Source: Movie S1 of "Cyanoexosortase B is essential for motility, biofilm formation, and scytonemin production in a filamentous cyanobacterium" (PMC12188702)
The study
The authors work with the filamentous cyanobacterium Nostoc punctiforme ATCC 29133. They delete crtB, a gene predicted to encode an exosortase (a membrane protein that processes certain exported proteins), and compare the deletion strain with the wild type.

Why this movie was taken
It is part of the basic description of the deletion strain. Filaments were induced in liquid culture to form hormogonia, the specialised filaments this species uses for gliding. Then 2 µL of culture was spotted on 0.5% noble agar medium, covered with a cover slip and filmed with a dissecting microscope. There is no fluorescent marker; filaments appear dark on a pale background. Left panel: wild type. Right panel: the in-frame crtB deletion strain, labelled "crtB". Images were taken every 15 s; the printed clock (minutes:seconds) runs from 00:00 to 29:45. Scale bar 250 µm in each panel.

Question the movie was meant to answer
How do individual filaments of each strain behave on the agar surface over about 30 min, and do the two strains differ?

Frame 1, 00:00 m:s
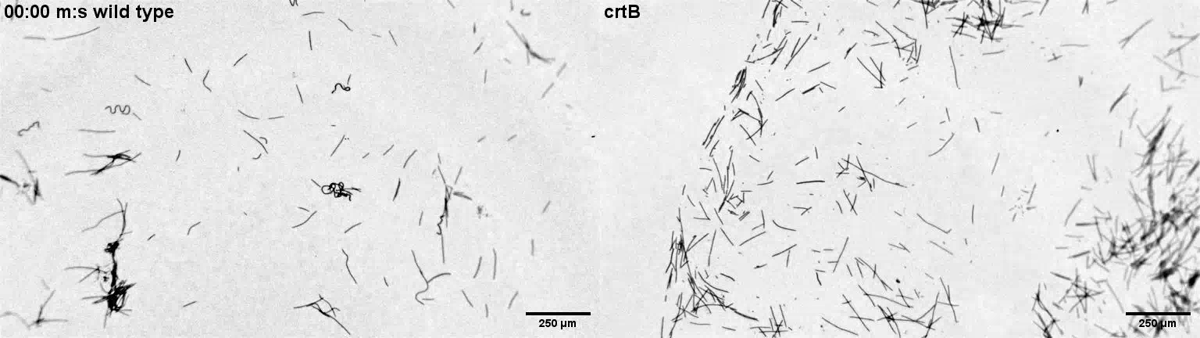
Each dark thread is a chain of *Nostoc punctiforme* cells, and the culture was induced to form hormogonia, the short-lived gliding filaments this species uses to disperse. Other work shows that hormogonia move with type IV pili set in rings near the cell junctions. The pili extend, attach and retract, pulling the filament along its long axis, and a secreted polysaccharide is also needed. Many motors along one chain must therefore pull in the same direction. CrtB is a predicted exosortase, which would process certain exported proteins in the membrane. Deleting it tests whether such proteins matter for moving over agar or for how filaments interact.

At time zero, wild-type filaments, mostly some tens to over 100 µm long, lie scattered singly, with a few tangled clusters. Several are thrown into serpentine waves or loops, so the chains are flexible. Those bends may be buckling, with rear cells pushing against a stalled front, but deposition could also bend them. The crtB filaments are similarly short but nearly all straight, and they lie more crowded, in loose criss-crossed groups and along a curved boundary that is probably the edge of the spotted drop. Loading could explain that crowding, and one frame cannot show who is moving.

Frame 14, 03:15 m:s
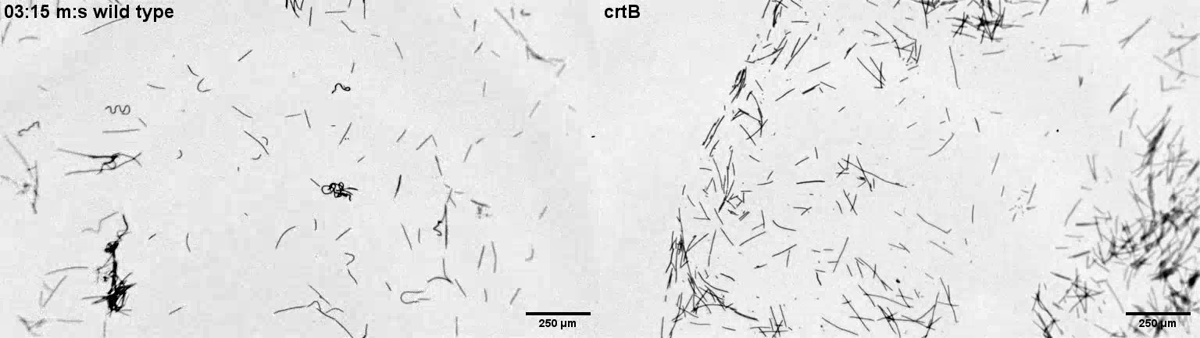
Wild-type hormogonia are gliding, and crtB filaments are not. One isolated wild-type filament slides steadily along its own axis, covering roughly 90 µm in 3 min 15 s. Another pulls free of the dense tangle lengthwise, so the chain's motors work together strongly enough to overcome contacts with its neighbours. Progress is uneven: the tightly serpentine filament barely changes. A gently curved one above the tangle becomes sharply kinked, and a short one bends into a hook. Bends forming while filaments move favour buckling under their own propulsion over deposition alone, probably where part of the chain advances against a snag.

The crtB filaments keep their positions and shapes, including isolated ones with clear agar ahead, so crowding cannot be the whole explanation. Their straightness fits a lack of propulsive force. This could reflect faulty pili, missing polysaccharide or incomplete hormogonium development; the movie cannot separate these.

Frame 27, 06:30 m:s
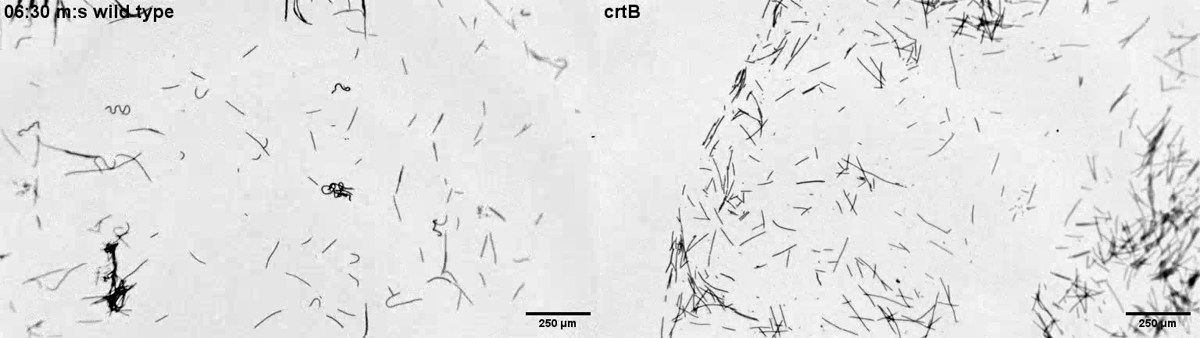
Wild-type hormogonia keep gliding, and now reshape one another through contact. One straight filament slides about 100 µm along its axis (roughly 30 µm/min, matching the earlier rate), meets a shorter filament at an angle, and the two swing into line as one overlapping, darker strand. In the smaller knot near the edge of the field, chains draw out at opposite sides: one end reaches a neighbouring filament, another extends the other way, and the compact centre opens into a loop. Such traction lengthwise probably undoes entanglement, while shared secreted polysaccharide may favour side-by-side alignment, though simple steric steering would also do it. At the top of the dense tangle, a hooked filament curls into a ring, which supports buckling against an anchored end. The serpentine filament and the central clump still barely move, so motility is not uniform.

The crtB filaments show no net displacement or bending. After 6.5 minutes, a brief pause looks less likely, but loss of pilus traction and failed hormogonium development remain indistinguishable.

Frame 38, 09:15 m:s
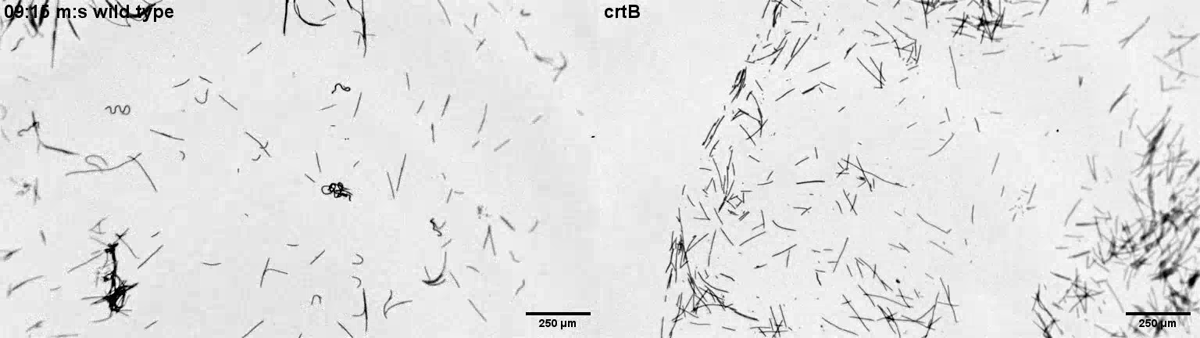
Wild-type hormogonia keep turning propulsion into both disentangling and new contacts. In the small knot, the dark overlapping strand slides off the loop and leaves it behind, its rear advancing roughly 85–90 µm in 2 min 45 s. Its front has met a paler filament already gliding toward the hooked one, and turns in alongside it. The joined tip crosses the hooked filament and emerges beyond, while the paler filament's tail draws in more slowly, about 55 µm, so the partners probably slide past one another as they travel the same way. A second filament draws its curved tail through a crossing and straightens. This strengthens the earlier idea that lengthwise traction undoes entanglement. The opposite happens elsewhere: a long filament slides into a junction with its neighbours, and together they end as a dense, curved bundle, probably because advancing cells are deflected and held there by contact or shared polysaccharide.

The serpentine filament and central clump remain stalled, perhaps because their motors pull against one another or are inactive.

The crtB filaments still neither glide nor bend, even when isolated, making a sustained motility defect more likely; its cause remains unresolved.

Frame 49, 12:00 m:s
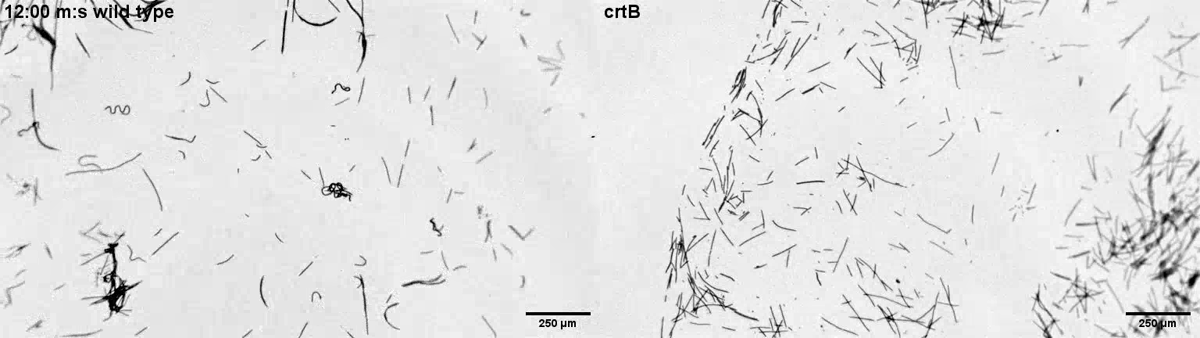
Wild-type hormogonia keep up steady, one-directional propulsion, which now separates some filaments and gathers others. The strand threading the small knot continues in its earlier direction. Its front advances roughly 90 µm beyond the hooked filament while its tail draws in by a similar distance, about 30 µm/min, and its sharp bend relaxes into a smooth arc. Cells along the chain are therefore probably still pulling in the same direction, with no sign of reversal. The filament that had drawn through the crossing now pulls clear, leaving a gap behind it.

At the upper edge, incoming filaments converge on one already gliding into open agar and form a thick bundle, so moving chains can accumulate by contact. The curved bundle formed earlier straightens and spreads lengthwise, so its members were not permanently held as I suggested; any adhesion there still allows sliding.

The serpentine filament and compact clump remain stalled. The crtB filaments stay immobile and form no new bundles, as expected if bundling depends on motility.

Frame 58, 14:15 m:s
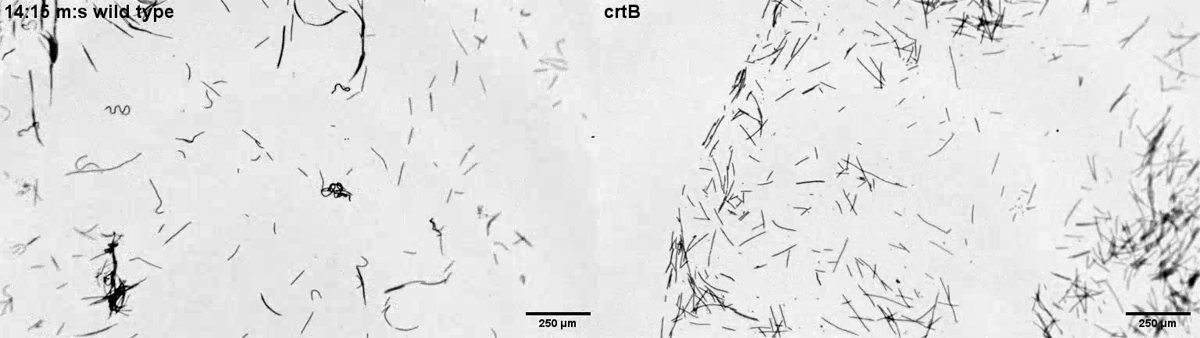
Wild-type hormogonia now show buckling directly. In the isolated, gently curved filament above the dense tangle, the leading tip stalls and hooks while the rear keeps advancing roughly 45 µm, turning a smooth arc into a tight crook. The cells behind evidently keep pulling after the front stops, and the flexible chain takes up the excess length; what holds the tip is unclear, since no neighbour blocks it.

Elsewhere, propulsion continues. The strand threading the small knot advances another 70 µm or so, at about 30 µm/min and without reversing. Beside it, the thick bundle at the upper edge moves the opposite way, its thin tip leading and its bulk following and compacting. Opposite travel by neighbours rules out fluid drift and argues against one shared directional cue. Another bundle draws out to a longer, thinner strand, again showing that associated filaments can slide past one another.

The serpentine filament stays stalled. The crtB filaments, still straight and immobile, show neither gliding nor the buckling that propulsion produces.

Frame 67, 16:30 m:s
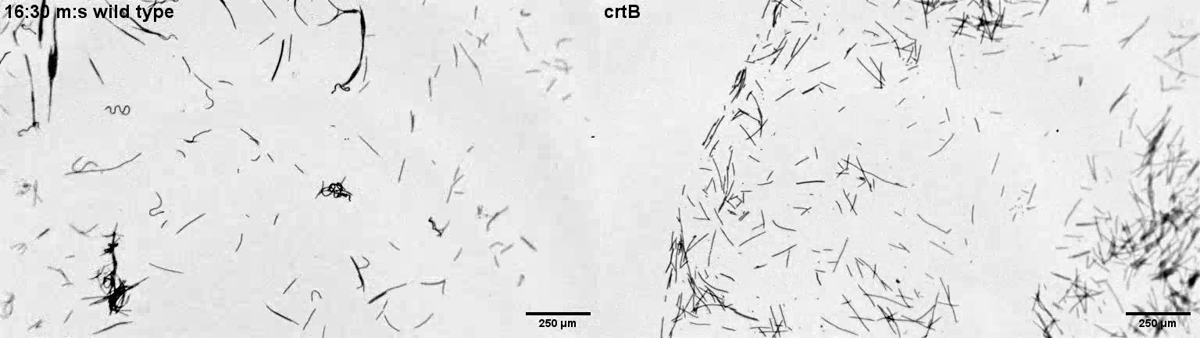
Wild-type motors keep working together along each chain, and buckling continues. In the isolated filament above the dense tangle, the tip stays stalled while the rear draws in a further 50 µm or so, and its single crook folds into an S. A second chain near the upper edge, straight before, ripples at its leading end from about 15:30. One stalled front can thus turn a straight hormogonium wavy, so the unchanging serpentine filament may be an endpoint of this process.

Neighbours still travel in opposite directions. The strand threading the small knot advances about 60 µm and its tail draws up to the hooked filament, which is barely displaced, so contact adds little drag. The thick bundle beside it advances at a similar rate (near 27 µm/min) the other way. The drawn-out bundle low in the field splits into separate pieces, again showing that side-by-side association is reversible.

The crtB filaments remain immobile and unbent.

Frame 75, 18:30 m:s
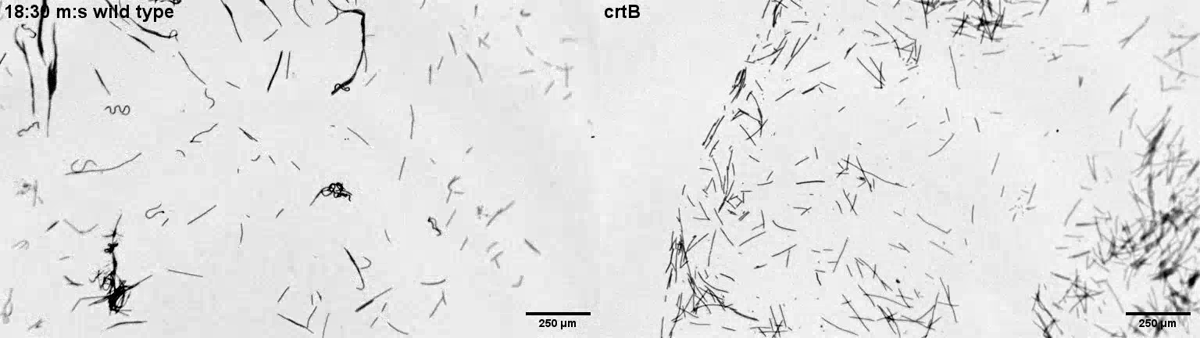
Wild-type hormogonia keep up coordinated traction, and crossing a neighbour does not visibly slow them. The strand that threaded the small knot pulls completely clear of the hooked filament, which stays behind as a kinked remnant in its old position. The strand's tail advances about 50 µm in 2 min, near 26 µm/min, essentially the rate it held while still crossing. Its front meanwhile joins a curved filament near the upper edge, and the junction thickens. Any drag or opposing pull from that neighbour is therefore too small to show at the tail. Beside it, the thick bundle travels the other way at a similar rate (near 28 µm/min), so opposite directions persist side by side.

Stalled fronts keep buckling: the S-shaped filament's rear draws in further and compacts its bends around a tip that stays in place, and a wavy leading end at the upper edge curls into a small loop. The long-serpentine filament still does not change.

The crtB filaments remain straight and in place, a lack of motion now sustained for over 18 min.

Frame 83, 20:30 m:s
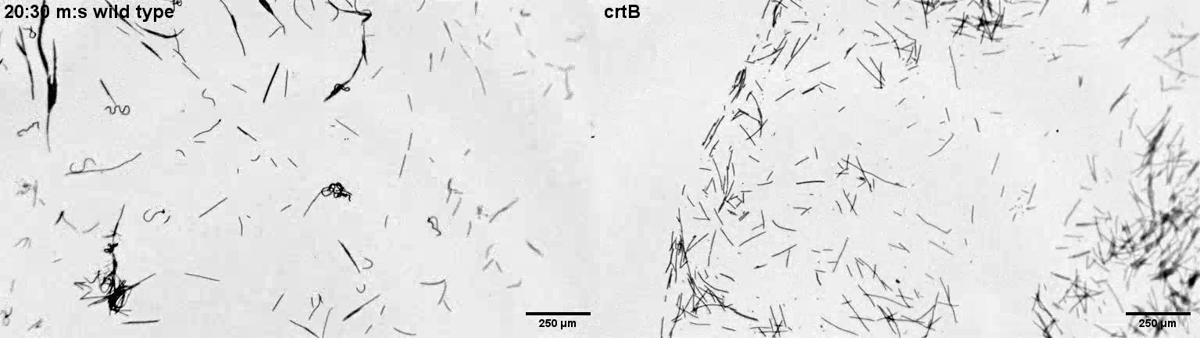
Wild-type hormogonia keep gliding steadily, and chains meeting head-to-tail now add to existing bundles without stopping them. The thick bundle at the upper edge advances about 50–55 µm in 2 min (about 27 µm/min) as a second thick strand closes the gap behind it and joins its dense body. Recruitment therefore adds little net drag, probably because the newcomers are pulling the same way.

The neighbouring strand, now joined to a curved filament, draws its tail in by about 60 µm in the opposite direction, so that junction does not hold it back.

Farther into the field, another thick bundle slides across a small coiled filament, its dark tip moving about 40 µm beyond it. The coil has kept its shape and place since the start, so it is an immobile neighbour rather than a buckled part of the bundle, and moving chains pass over it without dragging it along. A short filament glides at about 20 µm/min until its tip reaches the serpentine filament, which does not deform or resume gliding.

The crtB filaments still show no gliding, bending or recruitment.

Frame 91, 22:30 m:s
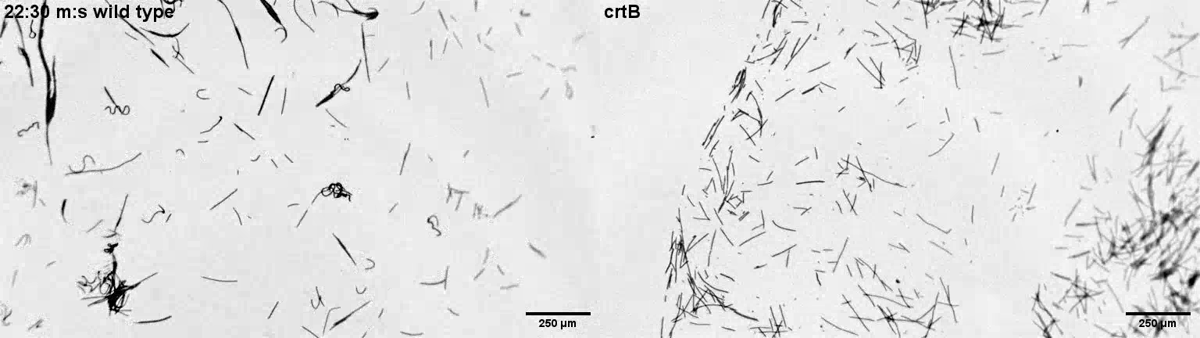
Wild-type hormogonia pass through obstacles and can recover from a stalled front. One filament slides clear of the compact central clump, about 50 µm in 2 min, leaving a gap behind it. It was a visitor: it had glided in from open agar, run along the clump's edge and come out the other side, and another filament now follows from the same edge. The folded clump itself does not move, so contact with it does not trap motile chains.

The S-shaped filament, stalled since about 13:00, changes too. From about 20:15 its front doubles back at the sticking point and extends roughly 25 µm the other way while its rear unrolls. Buckling can therefore redirect a blocked chain rather than only immobilise it.

Bundled chains keep their directions. The thick bundle near the upper edge advances about 50 µm (roughly 25 µm/min), while the neighbouring strand draws its tail up by a similar distance the other way. The dark tip of the bundle crossing the coiled filament moves about 35–40 µm farther as the strand behind it thins, and the coil stays put. The short filament that met the serpentine one slides on across it, more slowly, at perhaps 12–15 µm/min.

The crtB filaments remain immobile and unbent.

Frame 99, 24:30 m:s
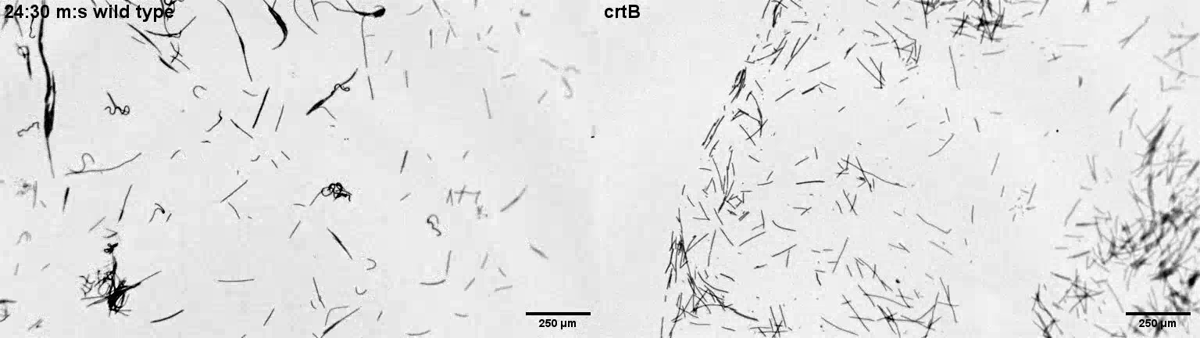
Wild-type hormogonia keep sharing traction within bundles, but where a leading end stalls, that traction goes into bending instead of travel. The thick bundle near the upper edge still advances, its dense body by about 50 µm and its thin tip by slightly less (roughly 22–25 µm/min). The strand that joined it moves along at the same pace, which supports recruits pulling in its direction.

The neighbouring strand behaves differently. Its tail draws in only about 30 µm, mostly before 23:45, then nearly stops as the loop ahead of it widens, so its rear was probably feeding excess length into a buckle. A broad bundle farther along the upper edge also curls its end into a hook, so even many chains together can bend.

The short filament pushes another 20–25 µm across the serpentine one, whose waves persist. Elsewhere, an arched filament partly straightens, so some bends are reversible.

The crtB filaments remain straight and in place, with no late onset of gliding.

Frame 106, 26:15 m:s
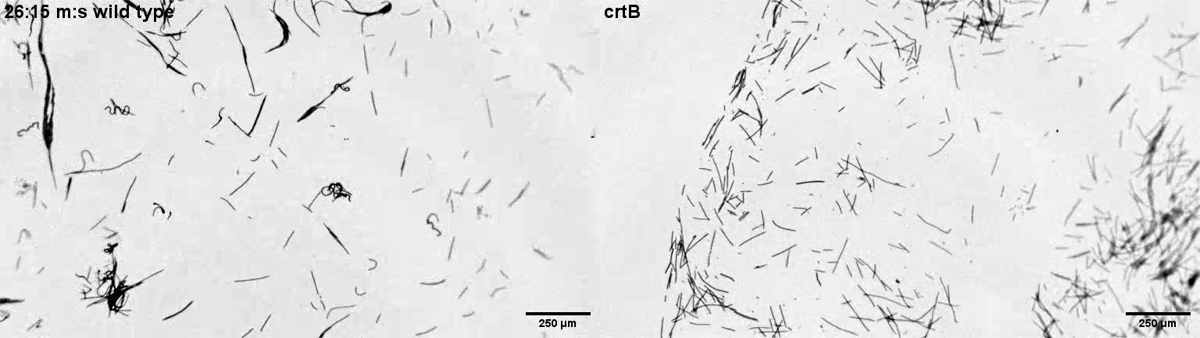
Wild-type hormogonia within one association can now be seen pulling opposite ways. Beside the thick bundle near the edge of the field, the strand that had been drawing its tail up toward a loop instead sends a thin tail back out, about 43 µm (near 25 µm/min). By 26:15 a gap separates it from the darker part left at the loop. This is the first sign of backward travel there: probably one filament reversed, or a companion pulling the other way came free, which fits the strand's earlier stall.

The thick bundle still advances about 42–45 µm (near 25 µm/min), while a short dark filament below it glides about 40 µm the opposite way, so direction remains set filament by filament. Near mid-field, two filaments meet end to end in a sharp V and do not align, so contact alone does not guarantee bundling. The short filament on the serpentine one keeps moving at about 15 µm/min, following the serpentine's curves closely, and its tip emerges on the far side. The stationary chain thus seems to steer it without holding it.

The crtB filaments remain immobile and straight.

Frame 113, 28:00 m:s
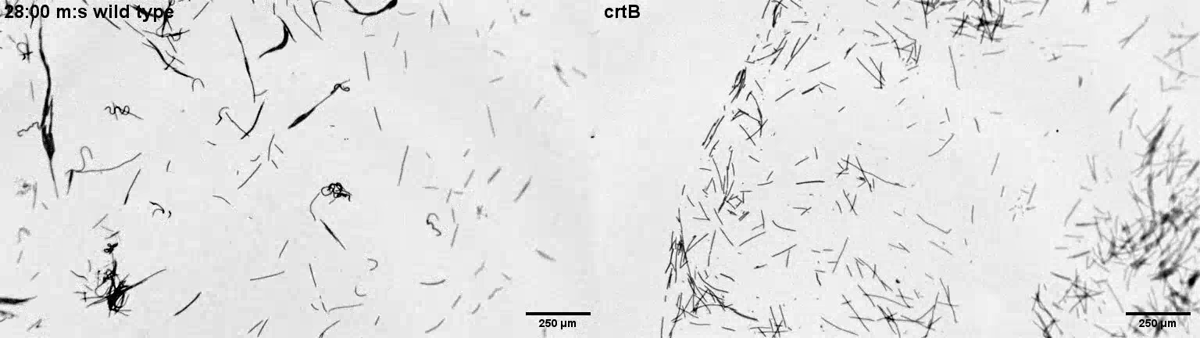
Wild-type hormogonia still advance within bundles, whose members now begin to part. In the thick bundle near the edge of the field, dense body and thin tip move about 40 µm (22–24 µm/min), but a trailing strand splays from the others and bows out toward the kinked, stationary filament, so following chains need not stay in line. The thin filament that parted from the looped strand travels on alone, about 43 µm farther from it, so the change of direction is sustained. Near the upper edge, the thick crescent-shaped bundle slides about 45 µm along its own arc, so curvature need not halt collective gliding.

Collisions end in different ways. In the sharp V, the darker filament bends at its front and pushes about 25 µm past the other's end, still at an angle and without aligning. A short dark filament meets the pale one near its end and slows to roughly half its speed. The chain crossing the serpentine filament turns out to be at least two: one tip gains about 40 µm along the serpentine's far side and a second leaves at a different angle. Beside the central clump, a passing short filament slides across the end of a chain trailing from it.

The crtB filaments remain immobile and straight.

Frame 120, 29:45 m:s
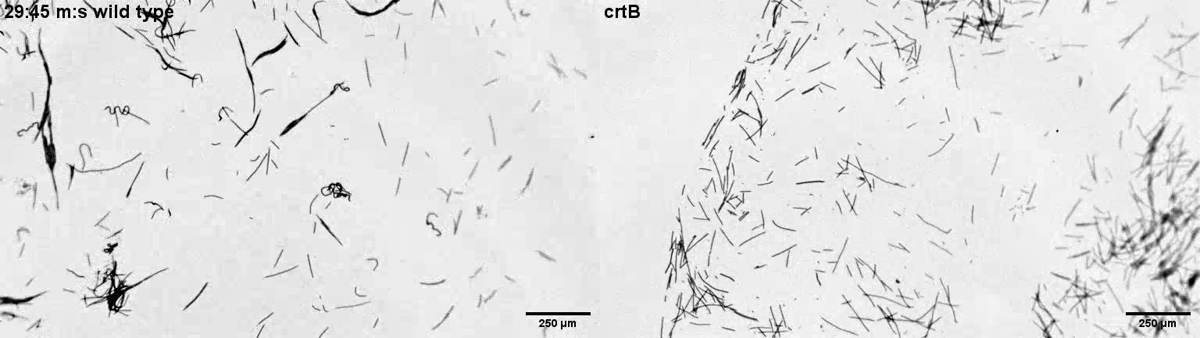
Wild-type hormogonia are still generating traction at the end of the recording. In the thick bundle, dense body and thin tip advance together, each about 40–45 µm (near 25 µm/min). A trailing strand slides forward, but its tip crosses the kinked filament and emerges beside the dense body instead of merging, so following a bundle does not guarantee joining it. The short dark filament pushes on about 20 µm at a steep angle to the pale one, whose near end lifts and bends while the rest stays put, so a gliding chain can push or drag an immobile neighbour. The two filaments that crossed the serpentine one each gain 25–30 µm in different directions, leaving its waves in place. The bundle beyond the coiled filament slides farther off it, trailing only a thin chain.

The crtB filaments remain straight and in place through 29:45. Over this period CrtB is therefore needed for visible gliding under these conditions, directly or through development. Its loss could affect pili, polysaccharide or hormogonium maturation; separating these needs molecular assays, and complementation would confirm the cause.

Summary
Wild-type hormogonia glide as chains of cells whose motors, type IV pili in rings near the cell junctions according to other work [PMC12288463], pull along a shared axis. They move from the first minute to 29:45. About two thirds of the isolated filaments that could be followed were gliding, typically at about 9–23 µm/min, the fastest above 30. Neighbours travelled in opposite directions, so neither drift nor one common cue explains the motion. Lengthwise traction drew chains out of tangles (03:15–12:00). Where a leading end stalled, cells behind kept advancing and the flexible chain buckled (13:00–18:30); one such front later doubled back and moved off (from 20:15). Contacts built bundles, and thick strands also glided in from the field's edge, so bundles were prominent by 18:30–29:45. They were dynamic: members slid past one another, split off or travelled on together at about 25 µm/min. A serpentine filament, a small coil and the central clump stayed in place while motile chains passed over or along them. The crtB filaments neither glided, buckled nor formed new bundles; their initial arrangement persisted throughout.

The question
The strains differ clearly. Most wild-type filaments glide, and many bend, meet or bundle, whereas crtB filaments stay straight and in place for about 30 min, none showing sustained gliding. The contrast is visible by 03:15. Comparing 00:00 with 09:15, 18:30 and 29:45 shows a rearranged wild-type field but an essentially unchanged crtB field. Isolated crtB filaments are also immobile, so crowding alone is not the cause. The movie does not show why motility is lost, and replicate fields and genetic complementation are not shown. The study's companion movie of added culture medium gives a hint. Some hpsE-G filaments (a strain tested for rescue by hormogonium polysaccharide) glided in wild-type medium, but none clearly did in crtB medium, so crtB medium probably lacks enough working polysaccharide. Nearly all crtB filaments stayed put even in wild-type medium over 9.5 min, so missing polysaccharide may not be the whole defect; pili and hormogonium development remain possible.

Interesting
1. Wild-type bundles move as fast as many of the quicker single filaments while gaining members (18:30–29:45). Their cells may share direction, or secreted polysaccharide may let filaments adhere yet slide. The behaviour is clear, the mechanism a guess. Tracking labelled filaments within bundles, with polysaccharide staining and secretion mutants, would test it.

2. Direction appears set filament by filament and rarely changes. Neighbours move oppositely, and one possible reversal appeared (24:30–26:15), perhaps a companion coming free instead. I am confident about opposite travel, less so about reversal frequency. In other work the protein HmpF moves to the leading pole when a filament reverses [PMC12288463]; imaging it while tracking filaments, with and without directional light, could show what sets direction.

3. Wild-type chains buckle and some stay serpentine, while crtB filaments remain straight. In other gliding cyanobacteria, filaments longer than about 150–160 µm tend to buckle when the front is blocked [PMC11178357]; the clearest case here was about 175 µm long. Propulsion probably causes much of the bending, and the later escape of that front suggests buckling can redirect a blocked chain. Altered stiffness in crtB cannot be excluded. Bending filaments in flow would compare stiffness; a pilus-motor mutant would show whether immobility alone gives straight filaments.

